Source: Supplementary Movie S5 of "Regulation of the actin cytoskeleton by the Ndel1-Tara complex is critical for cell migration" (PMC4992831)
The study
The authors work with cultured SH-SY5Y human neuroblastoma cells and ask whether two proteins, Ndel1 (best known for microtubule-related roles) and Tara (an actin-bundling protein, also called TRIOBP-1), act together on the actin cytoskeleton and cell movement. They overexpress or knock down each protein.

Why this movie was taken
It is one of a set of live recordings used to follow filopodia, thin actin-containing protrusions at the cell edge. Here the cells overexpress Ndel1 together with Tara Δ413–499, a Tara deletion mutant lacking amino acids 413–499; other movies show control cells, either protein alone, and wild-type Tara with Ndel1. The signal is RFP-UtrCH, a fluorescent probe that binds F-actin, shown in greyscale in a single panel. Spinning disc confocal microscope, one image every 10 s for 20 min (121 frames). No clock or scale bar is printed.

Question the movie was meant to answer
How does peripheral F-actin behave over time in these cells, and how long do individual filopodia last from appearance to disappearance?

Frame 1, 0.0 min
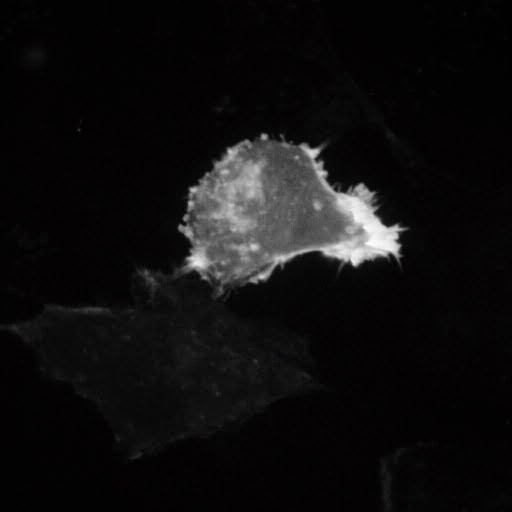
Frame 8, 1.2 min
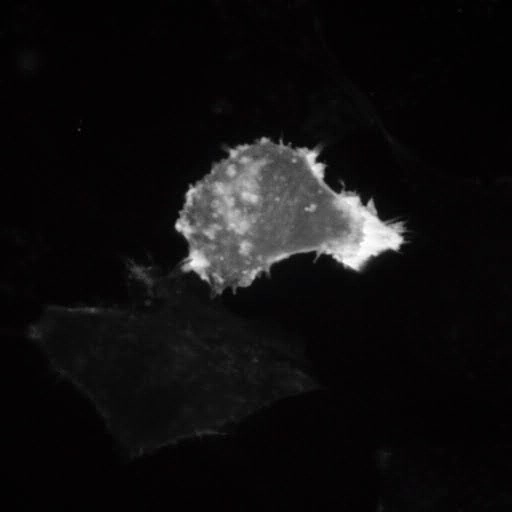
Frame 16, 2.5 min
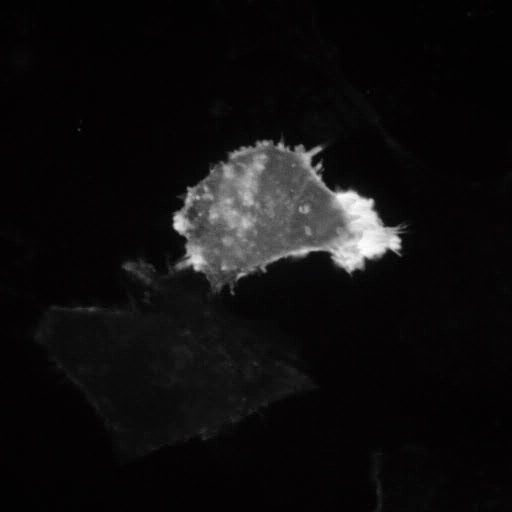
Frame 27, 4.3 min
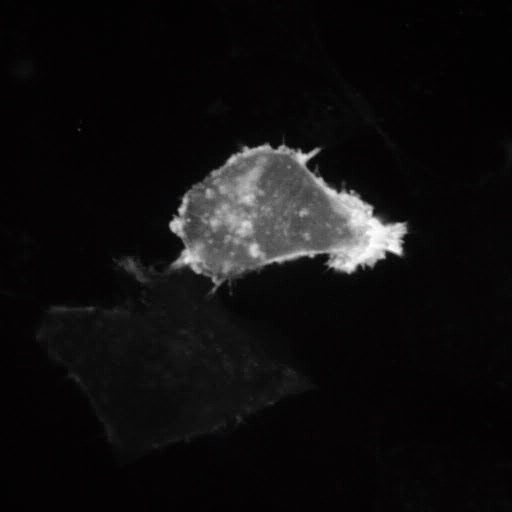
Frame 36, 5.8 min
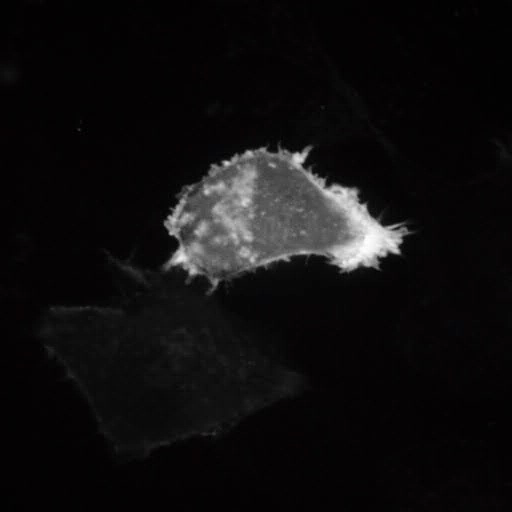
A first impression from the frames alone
The cell shifts away from its most F-actin-rich and most active end. Seen: the rounded end gains ground while the narrow tip withdraws, mostly in the second half, and a substrate speck stays fixed. The cap holds the strongest UtrCH signal and remodels constantly without net advance, while the outline becomes a taper with the cap at the thin end. Inference: the cap may be a contractile, uropod-like rear or a ruffle that fails to adhere, rather than a leading edge. If so, ruffling and filopodium counts at the brightest margin would measure unproductive or rear activity rather than migration.

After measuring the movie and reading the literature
Camera mark undermines claimed cell retreat
One cell does change from broad to tapered, but whether it truly moves away from its brightest, busiest end is undecided, because the "fixed speck" used to rule out picture drift is a mark that recurs at the same pixel in 5 of 6 movies.

What could not be tested comes first. There is no proven fixed point on the dish, no adhesion or myosin marker, and only one cell of this condition. So the direction in which the cell truly moves, and what the bright cap does for it, stay open.

What is seen is a change of shape. The cell narrows from 141 to 114 px (minor axis) and becomes a taper as its upper margin withdraws. In picture coordinates the rounded end gains 26 px, mostly in the first half; the cap holds and then withdraws 17 px in the second; the centroid moves 14 px left. The cap has the brightest rim, only narrowly so in the second half, and the fastest edge turnover.

The reader's control against drift fails. The speck lies at the same pixel, with the same companion mark, in 5 of 6 movies. It belongs to the camera or optics and says nothing about the dish.

How much the dish moved is disputed by my own measurements. For drift: a debris cluster and the neighbour cell's interior shift 7-9 px left, other objects more, and the stepwise spot median is 6 px left. All 5 other movies show net leftward spot motion of 10-46 px. Against drift: among 35 long tracks in this movie just 54% go left and the median is close to zero. The matching recovered a known shift to within 2 px, but debris may sit on dim cells and cells change shape, so this does not make them dish landmarks.

If the 7 px value holds, the cap advances about 10 px by ten minutes, when long filopodia fan from it, then ends about 6 px behind its start, and the centroid has still moved about 6 px away from it. With no drift the reader's raw shift stands; with more than 14 px it reverses.

The pattern did not repeat: in 0 of 4 other movies measured did the cell shift away from its brighter side, with coarse outlines and one cell each. Ordinary protrusion and retraction is the simplest account, about 65%. A uropod-like rear is possible; filopodia argue against it only weakly, because rears can be highly dynamic.

The paper's live figure, S5A, shows crops, lifetimes and counts, and the text read scores filopodia at a 'leading edge' without a stated rule. The reader's caution on which margin is counted is fair but undemonstrated. Rear-led movement, dynamic rears and adhesion-dependent backflow are known in other cells. Nothing new is demonstrated; these movies need registration before displacement is read from them.

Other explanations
(a) Contractile, uropod-like rear, about 12%. For: narrow end, late withdrawal, dark region (probably the nucleus, inferred) next to the cap with granules on the rounded side; a rear can be highly dynamic. Against: long filopodia and no withdrawal in the first half. Myosin test cannot be run. (b) Leading edge or ruffle failing to adhere, about 15%. For: highest turnover without net gain. Against: nothing decisive; adhesion test cannot be run. (c) Real movement toward the cap hidden by larger drift, about 5%. For: several objects shift 20-45 px. Against: best-matched debris and neighbour interior say 7-9 px, long tracks say about 0. (d) Focus shift, about 3%: rim and mean signal roughly constant, not excluded.

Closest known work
Nearest opened: PMC10881163 (by keyword): dynamic contractile actomyosin flow at the keratinocyte trailing edge, and irregular retraction of a narrow trailing edge in fibroblasts. Same: an active or narrow rear that retracts. Differs: another cell type, with Cdc42 activity and direction measured. Left as new: nothing demonstrated; only a one-cell lead in SH-SY5Y with Ndel1 plus the Tara mutant. PMC4992831 (source): same movie, measures filopodia, not polarity. PMC5863766: rear-led starts in Dictyostelium, where the rear has less F-actin. PMC3086868: low adhesion gives more backflow and variable edges in keratocytes. PMC11355451: stage-drift correction, tested partly on SH-SY5Y cells. All opened by keyword. Abstracts only: PMC8942371, PMC7380942.

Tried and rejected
The speck as drift reference: rejected. A single rigid drift value: not obtainable; references run from about 0 (long tracks) to -41 px. Patches that follow moving cells (fieldC, upper fibre) were not used. Saturation and threshold as causes of the outline change: rejected. My first version called the slide an image-drift artefact; I withdrew that because the long spot tracks in this movie speak against it. Not run: spots proven to be off every cell, S6 bright-rim direction, S7-S9, edge kymographs in all conditions.

